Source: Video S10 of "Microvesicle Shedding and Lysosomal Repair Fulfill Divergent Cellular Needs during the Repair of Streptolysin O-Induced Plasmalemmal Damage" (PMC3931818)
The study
The authors expose cultured human cells to streptolysin O (SLO), a bacterial toxin that forms pores in the plasma membrane, and use live imaging to study how cells respond to and cope with the damage. They compare two lines, HEK 293 (embryonic kidney) and SH-SY5Y (neuroblastoma).

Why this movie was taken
It gives a wide view of many HEK 293 cells during SLO treatment, for comparison with SH-SY5Y cells. The cells transiently express annexin A1-YFP (yellow), so brightness varies from cell to cell. Annexin A1 is a cytoplasmic protein that binds membranes when intracellular calcium is high, so its location reports calcium entry; the authors use its permanent move to the membrane as their read-out of lysis. Single panel, laser scanning confocal, 63x oil lens, 25°C, buffer with 2.5 mM calcium; SLO is normally 100 ng/ml. The movie spans 938 s (about 6 s per distinct frame, estimated). No clock or scale bar.

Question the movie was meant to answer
What happens to the shape and attachment of HEK 293 cells, and to their annexin A1, during exposure to SLO?

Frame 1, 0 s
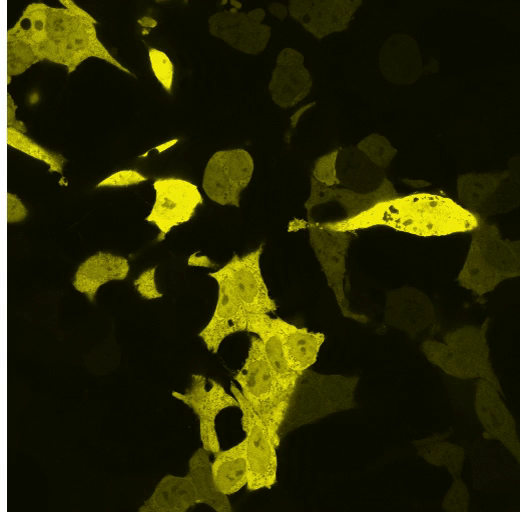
These HEK 293 cells are at rest, with plasma membranes that still hold calcium out. Annexin A1-YFP is spread through the cytoplasm and is somewhat weaker in the nuclei, with no continuous rim at the cell edge or nuclear envelope. The probe is left out of nucleoli and of many small cytoplasmic spots, probably organelles and vesicles; the brightest elongated cell also contains larger vacuole-like gaps. Cell-to-cell brightness reflects transient expression, and the dark spaces, including the rounded ones within the central cluster, may hold cells without the probe.

Most cells are attached and spread, with angular outlines and tapered processes suggesting adhesion sites under cytoskeletal tension, and many press against neighbours. A few are already rounder, so rounding alone will not prove toxin damage.

Resting cytosolic calcium is normally near 100 nM, against 2.5 mM in this buffer. SLO binds membrane cholesterol and assembles into large pores, which would let calcium flood in and drive annexin A1 onto acidic phospholipids. In other work, cells survive by plugging or shedding damaged membrane, so annexin can return to the cytosol; permanent membrane binding marks failed repair. The experiment tests which fate these cells meet, and whether they keep their shape and grip.

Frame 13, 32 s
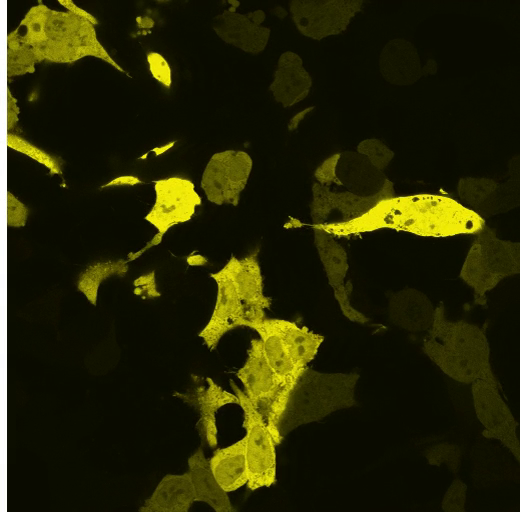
The HEK 293 cells show at most local signs of stress, and nearly all keep annexin A1 in the cytosol, so there is no clear sign of calcium flooding in or of lysis. A small cell fragment beside the bean-shaped cell shows rounded lobes from about 11 s, distinct by 32 s, and a fragment near the upper-left cluster also consists of round lobes. These could be blebs, where cytosolic pressure pushes out membrane that has come away from its actin cortex. The probe fills them, so they hold cytoplasm. Local calcium entry driving cortical contraction could produce them, though blebbing alone does not prove pore formation.

The bean-shaped cell loses its visible nucleus and part of its body, while the thin process linking it to the bright angular cell and other fine basal fibres come into view. A focal shift toward the substrate probably explains much of this, perhaps including the lobes, so I would not yet call it shrinkage or detachment. Most cells remain spread.

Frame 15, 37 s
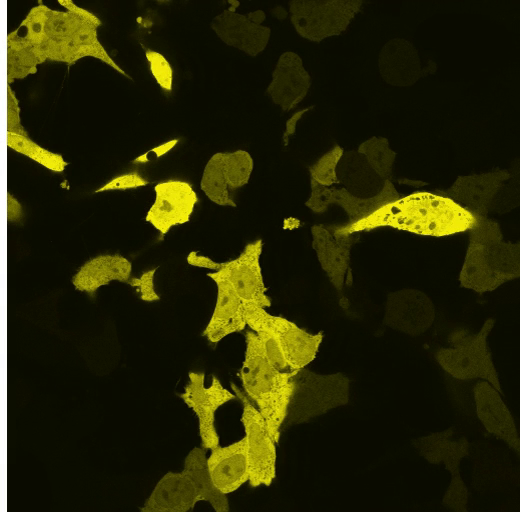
The HEK 293 cells are still intact and attached, and annexin A1 remains cytosolic, so the cells show no sustained, widespread calcium flood. The probe is still weaker in the nuclei, and no new continuous rim forms. The line between nuclei in the central cluster was already present at 32 s and probably marks a cell-cell border.

Most of the apparent reshaping is too broad and abrupt to be contraction. The bean-shaped cell regains its full body, fine basal fibres vanish and many cell bodies look fuller, as expected if the optical section has moved back up from the substrate. A seemingly separate piece now joins the central cluster as a hooked arm, while the brightest elongated cell loses its visible link to its knobbly tip, probably because that thin process lies below the section.

The fragment beside the bean-shaped cell now looks like a crescent with only small lobes left, so my earlier bleb-growth reading is weaker: sectioning through an uneven cell edge could explain it.

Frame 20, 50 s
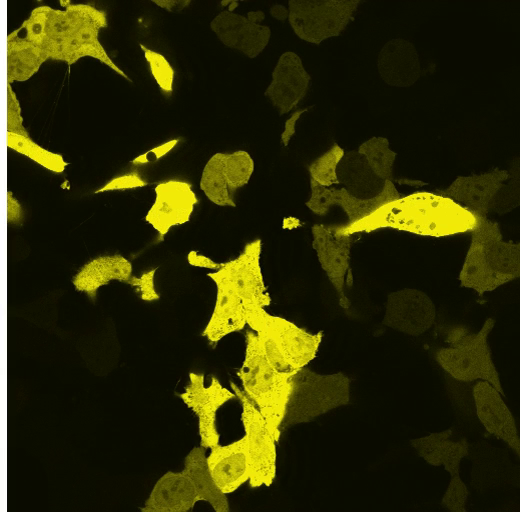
The HEK 293 cells are still holding their shape, their grip and a cytosolic pool of annexin A1, so nothing here points to lasting calcium entry or lysis. The probe brightens in many separate cells at once between 45 and 50 s, in nuclei as well as cytoplasm. Cells cannot make that much fluorescent protein in five seconds, and calcium-driven binding would move annexin to membranes rather than raise it everywhere, so a change in detection or focus is the likely cause. Nuclei remain outlined as weaker areas, although near-saturation in the brightest cells could hide a faint rim.

The spiky edges and tapered arms of the central cluster stay in place, as expected if adhesions still bear tension. Fine fibres below the upper-left cluster are visible again from 42 s, probably thin basal processes returning to the section rather than new retraction. The lobed cell above the central cluster now shows a line between its halves, so it is probably two cells pressed together.

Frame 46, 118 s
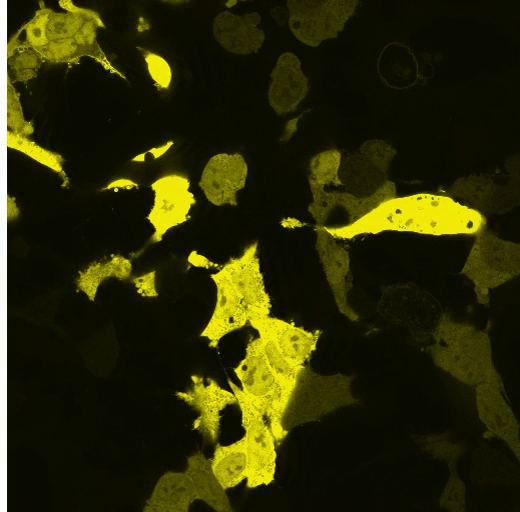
The first HEK 293 cells are now losing their calcium barrier, and they do so one by one. In the faint round cell set apart at the upper right, annexin A1 lines a small adjoining bleb by about 70 s, then binds the cell edge from about 84 s; the remaining pool draws back into an irregular central patch that has almost vanished by 118 s. The faint round cell to the right of the central cluster gains a rim by 84 s, then becomes speckled as its cytosolic pool fades. SLO pores probably let calcium in, which drives annexin onto acidic phospholipids; whether this is permanent, and so lysis, is not yet clear. By 118 s part of the upper-left cluster has a dimmer cytosol and a beaded edge, while the rounded compartments above it, probably nuclei since some hold nucleoli, stay filled.

Most other cells keep cytosolic annexin but show stress. The fragment beside the bean-shaped cell carries round lobes from about 70 s onward, which revives the bleb reading. The left arm of the central cluster narrows and becomes spikier, leaving a thin strand across a widening gap, probably contraction against remaining adhesions.

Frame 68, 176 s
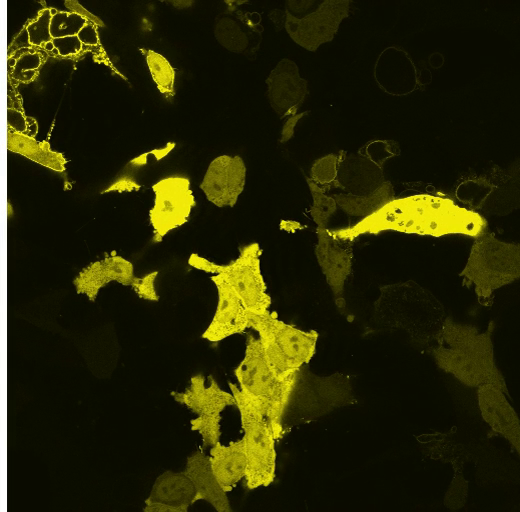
The HEK 293 cells are now failing in growing numbers, each on its own schedule, and the upper-left cluster shows the order within a cell: cytoplasm first, nucleus second. In its lower-left cell, the cytoplasm drains by 125 s and annexin A1 binds the edge and the nuclear envelope by 131-137 s. In the larger group above, the cytoplasm is drained and beaded by about 131 s while several tightly packed compartments, probably nuclei since some hold nucleoli, stay filled. Their nucleolar shadows fade at about 144 s, and by 149-158 s the probe leaves all their interiors for sharp envelopes. Nuclei switching almost together suggest that calcium rises in them at nearly the same time, perhaps through junctions or a shared cytoplasm. Other cells gain rims around the elongated cell and at the lower right. The isolated round cell has kept its rim for about 90 s, which favours failed repair.

Shape changes accompany the switch. Beaded strands, probably retraction fibres, span the gap beneath the upper-left cluster, and the tapered process below the elongated cell ends in round lobes. The central cluster keeps cytosolic annexin but grows edge blebs, consistent with cortical stress before any large translocation. Its faint right-hand neighbour dims and leaves bright specks along its margin, perhaps from early translocation or shed membrane.

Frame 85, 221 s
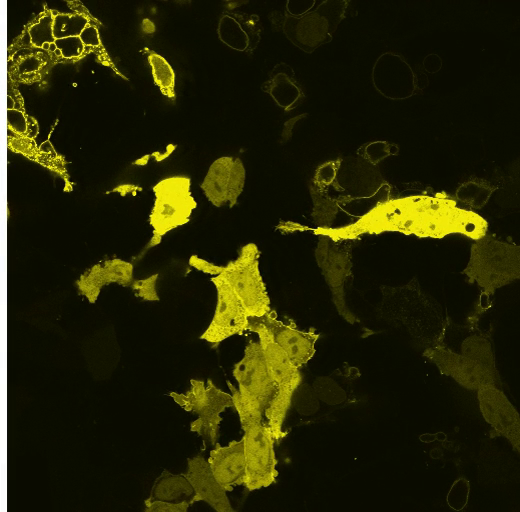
The HEK 293 cells keep losing their calcium barrier one at a time, and failure now enters the central cluster. Between about 206 and 221 s its left arm and its upper-right cell shift annexin A1 from cytosol to a bright, ruffled edge, fast enough to suggest abrupt calcium entry once SLO damage outpaces repair.

The upper-right cell's nucleus now outshines its drained cytoplasm, as do the two nuclei in the faint right-hand neighbour, so translocation, not just shed membrane, explains that neighbour's dimming. The nuclear pool probably lags because this large fusion protein crosses nuclear pores slowly, or because nuclear calcium rises later.

Faint cells near the top gain outlines from 192 s, and the last tapered cell of the upper-left cluster turns granular. The isolated round cell's rim has lasted about 135 s, strengthening the case for lysis. Small annexin-rich particles, one of them a hollow ring, now drift in the medium beside the upper-left cluster, where none were seen before lysis began; they are probably shed microvesicles, a known way for cells to discard SLO pores (PMC6420883).

The beaded strand below that cluster fades except for its lower part, through breakage or because the upper part leaves the section, and most cells hold their positions.

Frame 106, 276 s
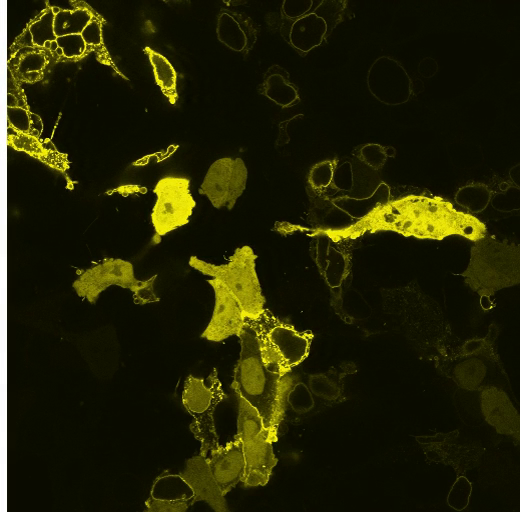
The HEK 293 cells repeat the two-step order of lysis, and one cell now shows it clearly from start to finish. In the central cluster's upper-right cell, the cytoplasm is drained and speckled by 231 s while the nucleus stays full; its nucleolar shadows fade by about 243 s, an envelope rim sharpens at 251 s, and by 257-269 s the nucleus empties onto it. The faint right-hand neighbour's nuclei empty by 231 s. A delayed rise in nuclear calcium probably drives this local binding, a better fit than my slow-export idea. Some faint rings I called cell edges may therefore be nuclear envelopes.

Damage keeps spreading. The fragment beside the bean-shaped cell, which blebbed early, shifts annexin to its membranes by about 243-256 s. The cluster's middle cell drains by 276 s with its nucleus still full, and in the cell below the elongated one the filled compartment becomes a bright outline between 268 and 276 s, probably its nuclear step. The left-arm cell loses its spikes and thins to a beaded strand below its nucleus, yet most bodies stay in place. The cluster's two top cells and the bright angular cell still retain cytosolic probe.

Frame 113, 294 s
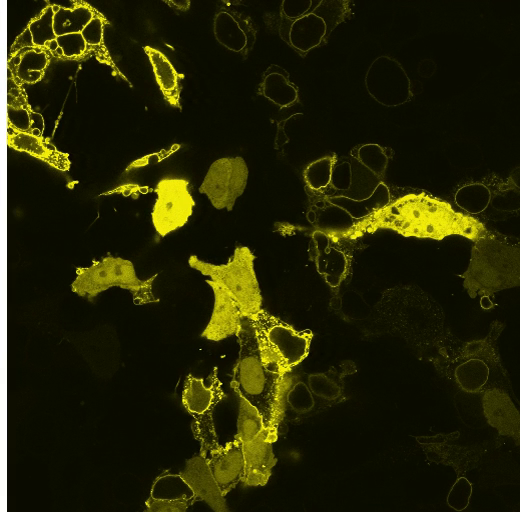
Nuclear translocation now follows cytoplasmic drainage in another HEK 293 cell. In the faint cell near the right margin, the nucleus is still filled at 284 s, but by 289 s annexin A1 has begun to leave its interior for a thin envelope ring, which is complete by 294 s. The left-arm cell is probably starting this step too, as its nucleus dims slightly and its envelope sharpens. The cluster's middle cell lags: its nucleus is still full while its drained cytoplasm turns speckled, probably as annexin binds internal membranes. The fragment beside the bean-shaped cell turns granular in the same way. This stagger fits calcium reaching a binding threshold separately in each nucleus.

The bright angular cell, the bean-shaped cell and the cluster's two top cells still hold cytosolic probe and their positions, so neighbours of failed cells can resist for minutes.

The beaded strand beneath the upper-left cluster spans the gap from about 282 s, so this thin attachment is unbroken. A focal shift probably returned it to the section, and probably also hides the elongated cell's thin process; the round lobes there may be blebs.

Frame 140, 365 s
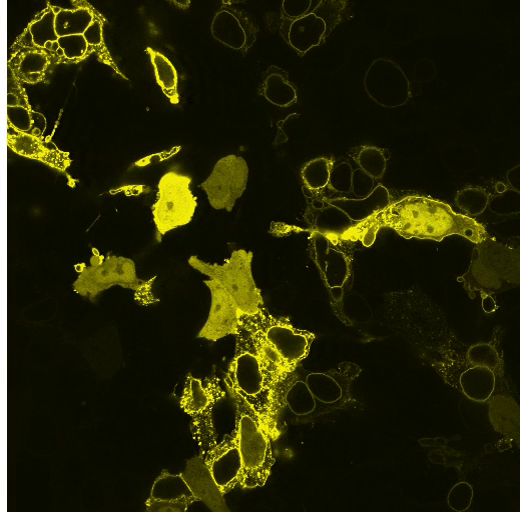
The brightest elongated HEK 293 cell, which kept its calcium barrier longer than its neighbours, is now failing, more gradually than the others. From 318 s a bleb swells beside its left arm and a rim sharpens. By 365 s annexin A1 has dimmed in its cytoplasm and lines its edge, but still fills the nucleus; some gaps I called vacuole-like are nucleoli. Its abundant probe may make translocation look slower.

The central cluster repeats the two-step order. The middle cell's nucleus gains a bright envelope at about 314 s and empties by 331 s, as does a lower neighbour's. Another lower cell drains its cytoplasm by 352 s with its nucleus still full, and by 365 s that nucleus too gains an envelope and starts to dim. Drained cytoplasm becomes coarsely granular, probably annexin on vesiculating internal membranes.

The bean-shaped cell's edge blebs enlarge from 318 s and gain annexin-lined membranes while its body stays cytosolic. Calcium is probably high only in the blebs, which may wall off damaged membrane and delay lysis, as reported for large blebs in other work (PMC6420883). Most cell bodies remain in place.

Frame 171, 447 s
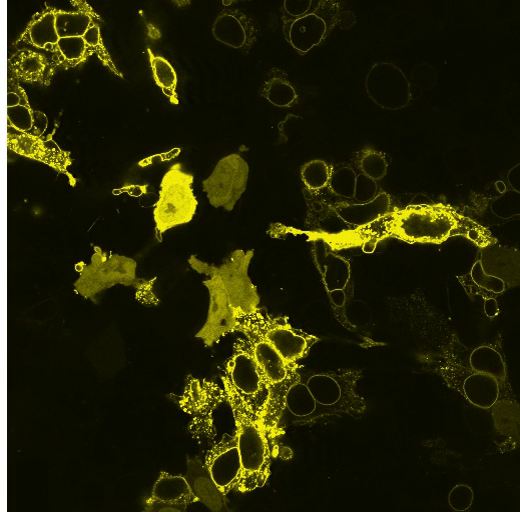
The bean-shaped HEK 293 cell shows that a large calcium response can be reversed. From about 368 s annexin A1 leaves its cytoplasm for the cell edge and internal specks; by 387 s the cytoplasm has lost about a third of its signal while the nucleus stays filled. The pool then returns and the specks vanish by 413-426 s, as expected if pores were plugged or shed and calcium pumped out. The thin process reaching from it to the bright angular cell dims and refills in step, so it probably belongs to the bean-shaped cell. At 444 s that process alone turns hollow, its annexin again on membranes, while the body stays cytosolic.

The brightest elongated cell instead completes lysis in two steps. Its nucleolar shadows fade by 391-405 s, between 405 and 420 s annexin leaves the nucleoplasm for a thick envelope, and the interior is dark by about 444 s. A lower cluster nucleus empties by 391 s, and one near the lower right margin by 405 s. Another nucleus in the cluster looks larger by 420 s, through swelling or a focal shift. The bottom angular cell's cytoplasm is dimmer than an oval, probably its nucleus.

The right top cell's tip briefly gathers annexin at about 400 s. It, its partner, the bright angular cell and that cell's dim neighbour still resist. Lysed cells largely keep their positions.

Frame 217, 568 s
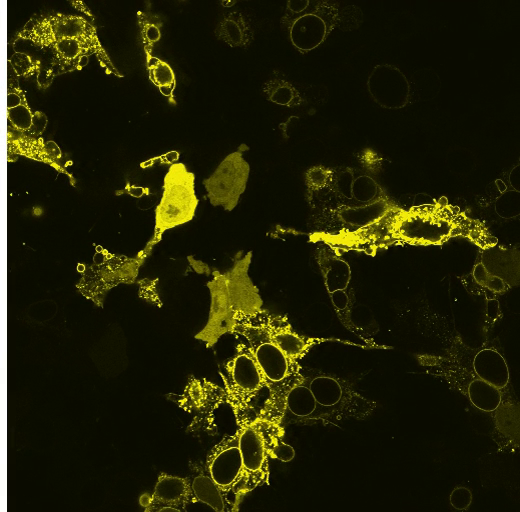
The bean-shaped HEK 293 cell now loses its calcium barrier a second time, so its earlier recovery was only temporary. The failure appears to spread from its thin process, already hollow with membrane-bound annexin A1, to the body: the far edge sharpens at about 457-468 s, and by 486 s the cytoplasm is dimmer and speckled. This time the cytosolic pool does not return. The nucleus still holds probe at 568 s, so nuclear translocation, usually the second step, lags by over a minute. Its small blebs persist as hollow, annexin-lined rings, some perhaps shed. The bottom angular cell also drains its cytoplasm around a filled, newly rimmed nucleus.

The bright angular cell stays cytosolic although the failed cell's granular process reaches it, with a sharp boundary between the two, which argues against freely shared calcium here. Its dim neighbour and the central cluster's two top cells also resist.

Long fibres come into view while nuclear outlines in the upper-left cluster shrink amid granules, probably a section closer to the substrate there, although nuclear shrinkage or lifting is possible. Most lysed cells remain in place, still tethered by thin processes.

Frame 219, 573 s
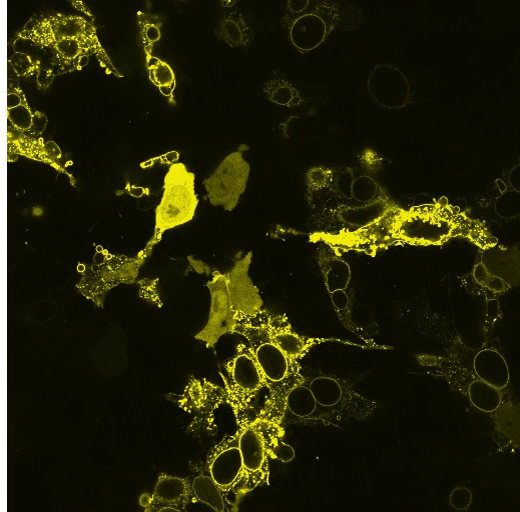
One of the central cluster's two long-resistant HEK 293 top cells, the left one, now probably starts to lose its calcium barrier. Annexin A1, already slightly enriched at its upper tip at 568 s, forms a sharper cap there by 573 s, next to a small bleb, and a more continuous line along the border with its right-hand partner. The cytoplasm beneath the cap dims a little while the nucleus stands out more clearly, as in the first step seen in other cells. Lysed neighbours look unchanged, so a focal shift is less likely, but one frame cannot separate early lysis from a local calcium rise that repair could still reverse.

The right-hand partner keeps an even cytosolic pool despite the long shared border, so any calcium entry is not yet spreading across it. The bright angular cell and its dim neighbour also resist, and the bean-shaped cell's nucleus still holds probe. No cell visibly detaches.

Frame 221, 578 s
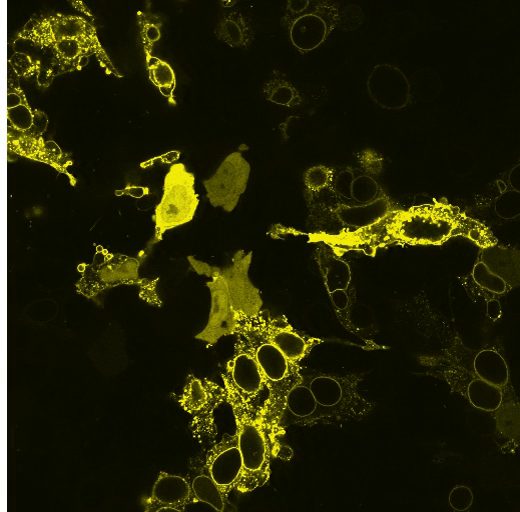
The left top HEK 293 cell of the central cluster has probably reversed its calcium rise. Annexin A1's cap at the upper tip shrinks to a small spot, and the line along the border with its right-hand partner fades, while the cytoplasm keeps an even pool. The lysed cells have held their membrane-bound probe, so this cell probably had a brief, local calcium entry that pumps and membrane repair cleared, making my reading of probable early barrier loss premature. The bean-shaped cell's longer response near 390 s shows that such a reversal can involve a whole cytoplasm. The evidence here is weakened by a simultaneous focal shift, probably upward: thin processes fade while nuclear outlines sharpen across separate cells.

This section shows the bean-shaped cell's nucleus more clearly, still filled amid drained, granular cytoplasm, so its second step remains delayed. The bright angular cell, its dim neighbour and the right-hand top cell still hold cytosolic probe. The gap between the angular and bean-shaped cells is probably the latter's process leaving the section, not detachment.

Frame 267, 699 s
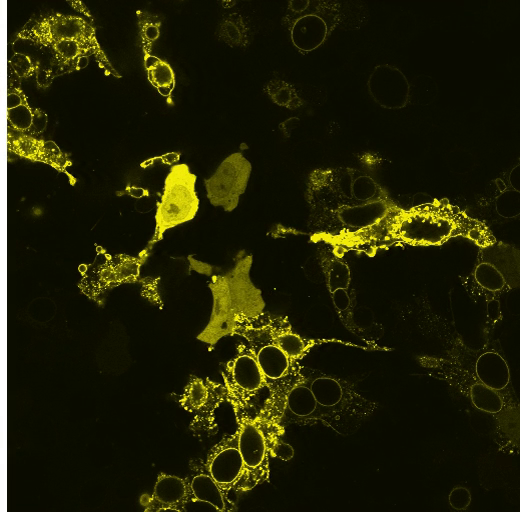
The remaining HEK 293 cells now divide between completed lysis and continued resistance. The bottom angular cell, whose nucleus was still partly filled, now holds annexin A1 on a sharp envelope around a dark interior, so its nuclear step is finished. The bean-shaped cell probably follows: its nucleus stays filled to about 638 s, then dims and blends into granules by 699 s, more than two and a half minutes after its cytoplasm drained. Nuclear outlines elsewhere also shrink or turn granular as fibres reappear, so a section nearer the substrate may exaggerate this loss.

The left top cell keeps its cytosolic pool for two more minutes, which strengthens the recovery reading. Its tip gathers annexin into a compact, bright knob from about 619 s, probably damaged membrane confined or plugged there. Its partner, the bright angular cell and that cell's dim neighbour also still resist, perhaps through fewer pores or better repair. Lysed cells remain in place, with thin processes still extended, so losing the calcium barrier has not released them. Small annexin-rich particles keep drifting past them in the medium, probably shed microvesicles.

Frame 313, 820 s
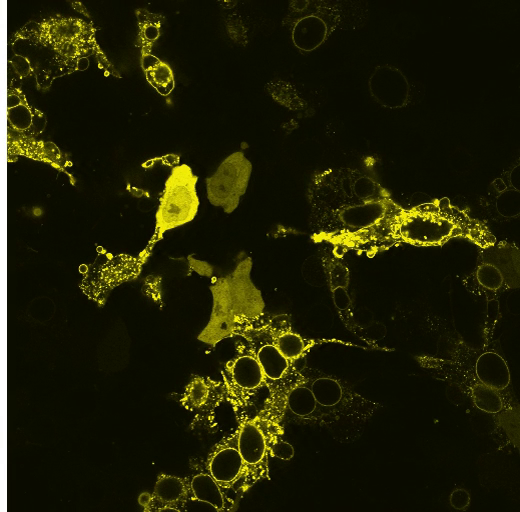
The HEK 293 population has mostly reached an end state: no further cell clearly loses its calcium barrier, and lysed cells keep annexin A1 on membranes, as expected if repair has failed permanently. The bright angular cell, its dim neighbour and the central cluster's two top cells all keep cytosolic pools. The left top cell's knob now looks like a small annexin-lined ring beside an otherwise even cytosol, which supports confinement of damaged membrane in a bleb.

Lysed nuclei may still be changing mechanically. In the central cluster, the small nucleus on the right gains a fuller, sharper outline, while its emptied neighbour becomes angular and narrower by 799-820 s. Swelling of one against the other is possible, but a focal shift could contribute. The bean-shaped cell is now granular throughout with no filled nucleus, supporting a completed second step, though the section may lie below the nucleus.

Bodies and thin processes stay in place, so lysis has not caused detachment over these minutes.

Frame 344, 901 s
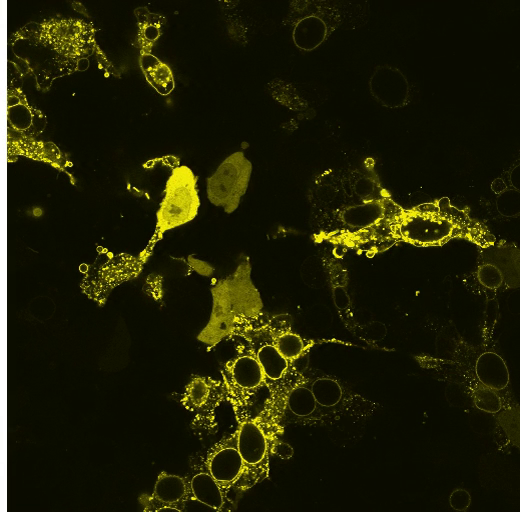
The HEK 293 cells hold their end state: no further cell clearly loses its calcium barrier, and annexin A1 stays on membranes in the lysed ones. Several minutes without return to the cytosol fits failed repair, since surviving cells normally pump calcium out and release annexin. The bright angular cell, its dim neighbour and the central cluster's two top cells keep cytosolic probe and visible nuclei or nucleoli. The left top cell's knob remains confined at its edge, in keeping with contained damage. The angular cell shows short edge spikes from about 862 s, and the right top cell a few marginal dots at 901 s. These may be small protrusions or local membrane stress, but a slight focal shift, which also sharpens fine fibres, could reveal them.

In the cluster, the emptied nucleus stays indented beside its rounder neighbour, so pressing is plausible. Lysed bodies and thin processes remain in place, so attachment outlasts the membrane barrier, probably because adhesions and cytoskeletal remnants still anchor them.

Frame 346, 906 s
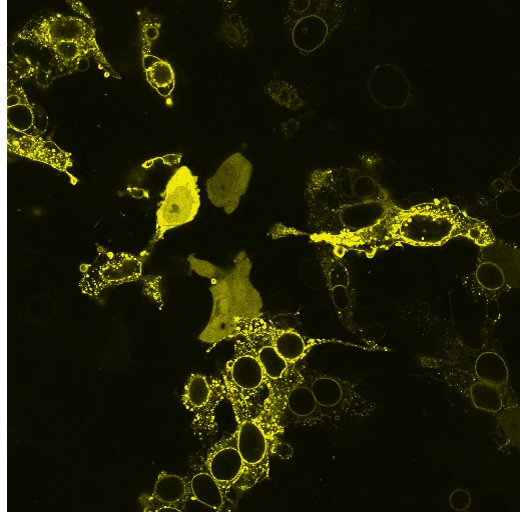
The HEK 293 cells remain in their end state, and a sudden shift of the optical section, probably upward, now lets several lysed cells be checked. The bean-shaped cell shows a complete annexin A1 outline around a largely emptied nucleus, ringed by granular cytoplasm, so its nuclear step is finished, as suspected. Two outlined nuclei also reappear within the upper-left cluster's granules, so their earlier shrinkage was mainly a matter of section height rather than nuclear collapse.

The bright angular cell, its dim neighbour and the central cluster's two top cells keep even cytosolic probe. The marginal dots on the right top cell mostly fade, so they were not the start of translocation, while the left one's annexin-lined knob persists.

The lysed elongated cell's thin process again joins its knobbly tip, and the hooked arm rejoins the central cluster. Five seconds is too short for regrowth: both were probably attached throughout, supporting lysis without detachment.

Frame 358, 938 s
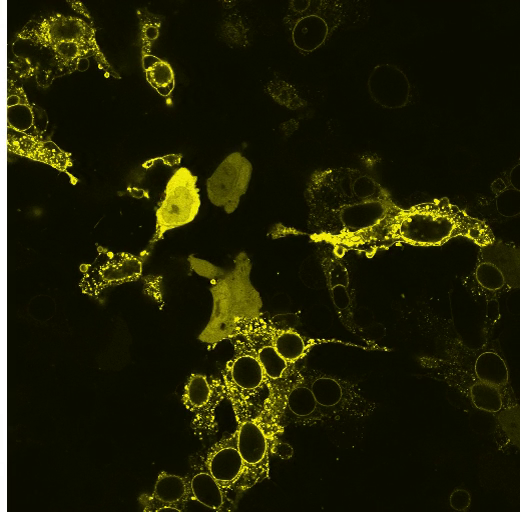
The HEK 293 cells end the movie split between stable lysis and continued resistance, with no new failure in the last half minute. Lysed cells keep annexin A1 on nuclear envelopes and cytoplasmic granules, as expected if their pores stay open and calcium stays high. The bright angular cell, its dim neighbour and the central cluster's two top cells still hold cytosolic probe and visible nuclei or nucleoli. Two dim cells at the right margin also hold diffuse probe, so my list of survivors was too short. The left top cell's annexin-lined knob remains confined, consistent with contained damage.

Small dark spots in the right top cell's arm probably are organelles entering the section, not early translocation.

The lysed elongated cell's process and the lysed central cluster's long beaded strand remain extended. Over about 15 minutes, SLO thus causes staggered blebbing, local retraction and lasting annexin binding, while most bodies stay in place, probably held by surviving adhesions and cytoskeleton.

